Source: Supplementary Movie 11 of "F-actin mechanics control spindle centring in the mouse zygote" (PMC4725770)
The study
The authors fertilise mouse oocytes in vitro and film the first embryonic division live. They use drugs, injected cRNAs and mechanical measurements to test what positions the pronuclei, chromosomes and spindle in a cell without true centrosomes.

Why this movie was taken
It is a drug test at the start of the first mitosis. A one-cell embryo, which carries separate maternal and paternal sets of chromosomes, was treated with 1 µg/mL cytochalasin D, which depolymerises F-actin, around nuclear envelope breakdown (NEBD). It expresses histone-RFP, which labels chromosomes (purple/magenta, Z-projection over 20 µm), overlaid on transmitted light (grey). Single panel. Imaging is by spinning disk microscopy at 37 °C, from NEBD, with one picture every 30 min; there are 3 frames, so about 1 h in total. No clock is printed. Scale bar 10 µm. An untreated embryo is shown in a separate movie.

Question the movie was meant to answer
When F-actin is depolymerised around NEBD, how do the two parental sets of chromosomes behave, and where are they relative to each other and to the embryo centre over time?

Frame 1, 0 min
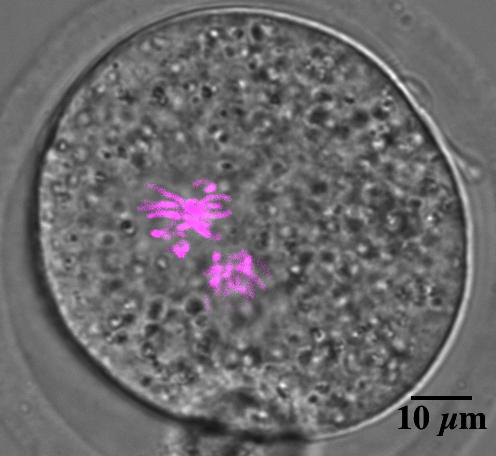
The mouse zygote enters its first mitosis with its two parental genomes still apart, each having been packaged in its own pronucleus. Once the envelopes break down, microtubules, which in this cell grow from many acentriolar organising centres rather than centrosomes [PMC8563290], must capture both chromosome sets and bring them to the cell centre, so that division yields two similar blastomeres. In other work, pronuclear migration in mouse zygotes uses actin as well as microtubules, and cytochalasin D blocks it [PMC7864974]. Here cytochalasin D removes F-actin around NEBD, testing whether gathering and centring the chromosomes still need it, or whether microtubules suffice. Neither actin nor microtubules are labelled, so their roles must be inferred from the chromosomes.

The embryo is probably a little past NEBD: histone-RFP marks condensed chromosomes in two separate clusters with no clear pronuclear outline, whereas the study's untreated embryo still shows round pronuclei in its first frame. One set is splayed into elongated arms around a dense core, perhaps because microtubules are already engaging it; in the study's nocodazole-treated embryo both sets stay as compact clumps. The other set here is more compact. Histone-RFP cannot say which is maternal. The clusters lie roughly 12 µm apart, centre to centre, the splayed one about 11 µm and the compact one about 9 µm off the centre of this roughly 70 µm cell, on the same side. The genomes are therefore close but neither united nor centred.

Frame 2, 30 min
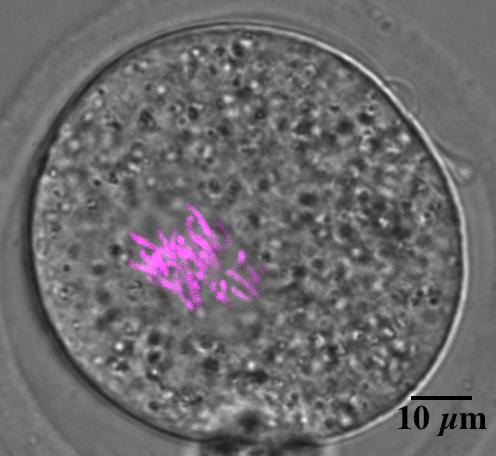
The two parental chromosome sets have largely gathered into one prometaphase group despite cytochalasin D, so their coming together probably does not need intact F-actin. Microtubules growing around and between the genomes are the likely agents: in this study's nocodazole-treated embryo the sets, which began farther apart (about 20 µm), stay separate for 3 h. Actin may still help earlier; in other mouse embryo work a nuclear actin network gathers chromosomes within minutes of NEBD [PMC12719554]. Histone-RFP now marks one loose field of separate rods, about 23 µm long, where there had been two clusters. A few chromosomes still sit slightly apart on the side nearer the cell centre, and no metaphase plate has formed. Because this is a Z-projection, some overlap could come from sets lying at different depths, and parental identity can no longer be followed.

Centring has not accompanied gathering: the combined mass lies about 10 µm from the embryo centre, no nearer than the two sets' midpoint at the start (about 8 µm). Inward movement may depend on actin, or may simply come later; this movie alone cannot separate these. Smoother cytoplasm reaches several micrometres beyond the chromosomes, where before it hugged each set more closely. It may be an organelle-poor zone made by the assembling spindle, which is unlabelled, or partly the space the pronuclei left.

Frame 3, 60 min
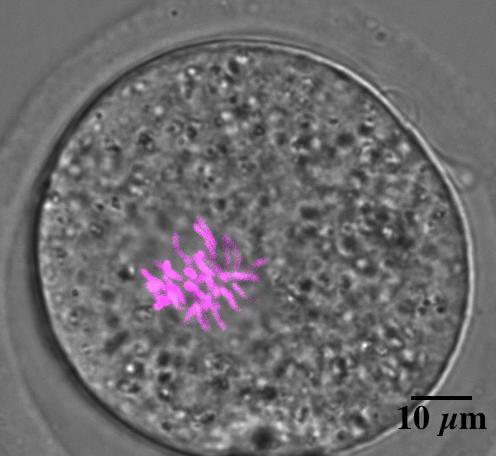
The parental chromosomes all but finish joining into one group but still do not centre, so the two processes look separable under cytochalasin D. The chromosomes that sat apart on the side nearer the cell centre have become continuous with the main field, except perhaps one faint short rod at its inner edge. The field has become rounder rather than smaller: its long axis has shortened from about 23 to 20 µm while its overall footprint is unchanged. Microtubule capture, probably with kinetochore motors, is the likely cause.

Histone-RFP still shows separate, variously oriented rods, many with arms splayed outward, so the embryo remains in prometaphase without a plate. That need not be a defect: the study's untreated embryo also has no tight plate 60 min into its movie. One group also does not mean mixed genomes: other work finds a separate spindle around each parental set, keeping them apart through the division [PMC8563290].

The chromosome mass stays about 10 µm from the embryo's centre once drift of the whole cell is allowed for. This fits a need for F-actin, perhaps in the cytoplasmic meshwork or the cortex; in other work latrunculin given just after NEBD makes the two blastomeres less equal [PMC12339001]. The untreated embryo's two sets straddle its centre by this time, their midpoint about 2 µm off, but they started nearer to it, so starting position and later, slower centring remain possible explanations.

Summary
At the first mitosis, the mouse zygote must bring two separately packaged parental genomes to its centre without true centrosomes. Microtubules from many acentriolar organising centres capture the chromosomes; other work suggests that actin helps position them. Under cytochalasin D, this embryo gathered its genomes but did not centre them. At 0 min, histone-RFP marked two condensed sets about 12 µm apart, both on the same side of the cell centre, one with long splayed arms and one compact. By 30 min the sets had largely merged into one loose field of rods, with a few chromosomes apart on its inner side. By 60 min nearly all of these had joined a single, rounder group. Its rods still pointed in many directions, so the embryo was in prometaphase, with no plate or anaphase. The two sets' midpoint began about 8 µm from the centre, and the group lay about 10 µm away at both later times. Microtubules probably drove the gathering: they are unlabelled here, but the study's nocodazole-treated embryo kept its sets apart for 3 h.

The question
With F-actin targeted by cytochalasin D, the parental chromosome sets still come together but do not move to the embryo centre. The 0 and 30 min frames show the gathering, and the 60 min frame shows it nearly completed. All three show the off-centre position, with no inward movement even allowing for drift of the whole cell. The movie answers the descriptive question clearly for this embryo over one hour, but answers what actin does only partly. In the separate untreated movie the sets join between 60 and 90 min, 1 to 2 µm from the centre, but they started nearer to it, with their midpoint about 4 to 5 µm off, so the two embryos are not matched. There is also no actin signal to confirm depolymerisation and no later frames, and projection hides depth. A need for F-actin in centring is therefore supported, not proven. In other work, latrunculin just after NEBD makes the blastomeres less equal [PMC12339001], which agrees.

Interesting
First, the two parental sets looked different at 0 min, one splayed and one compact. The untreated embryo shows a similar mismatch 60 min into its movie, and the nocodazole embryo shows no splayed arms, so one genome may be engaged by microtubules earlier; the sets may also simply be seen from different angles. Confidence is low; parent-specific chromatin marks, tubulin labelling and faster three-dimensional imaging would test this.

Second, the cytoplasm next to the chromosomes is smoother than elsewhere in all three frames, and this zone reaches a little farther out at 30 and 60 min. An assembling spindle may exclude organelles even when actin is disrupted, or the zone may partly be left by the pronuclei. Confidence is moderate that the zone exists and low on its growth and cause; tubulin and organelle markers, with nocodazole as a test, would help.

Third, the chromosomes joined near their starting region, with the merged group no closer to the centre than the original midpoint. Local forces between the sets may therefore act separately from those that centre them. Confidence is moderate; tracking many embryos that start equally off-centre, with actin or microtubules disrupted separately and cytochalasin washed out, would test it.

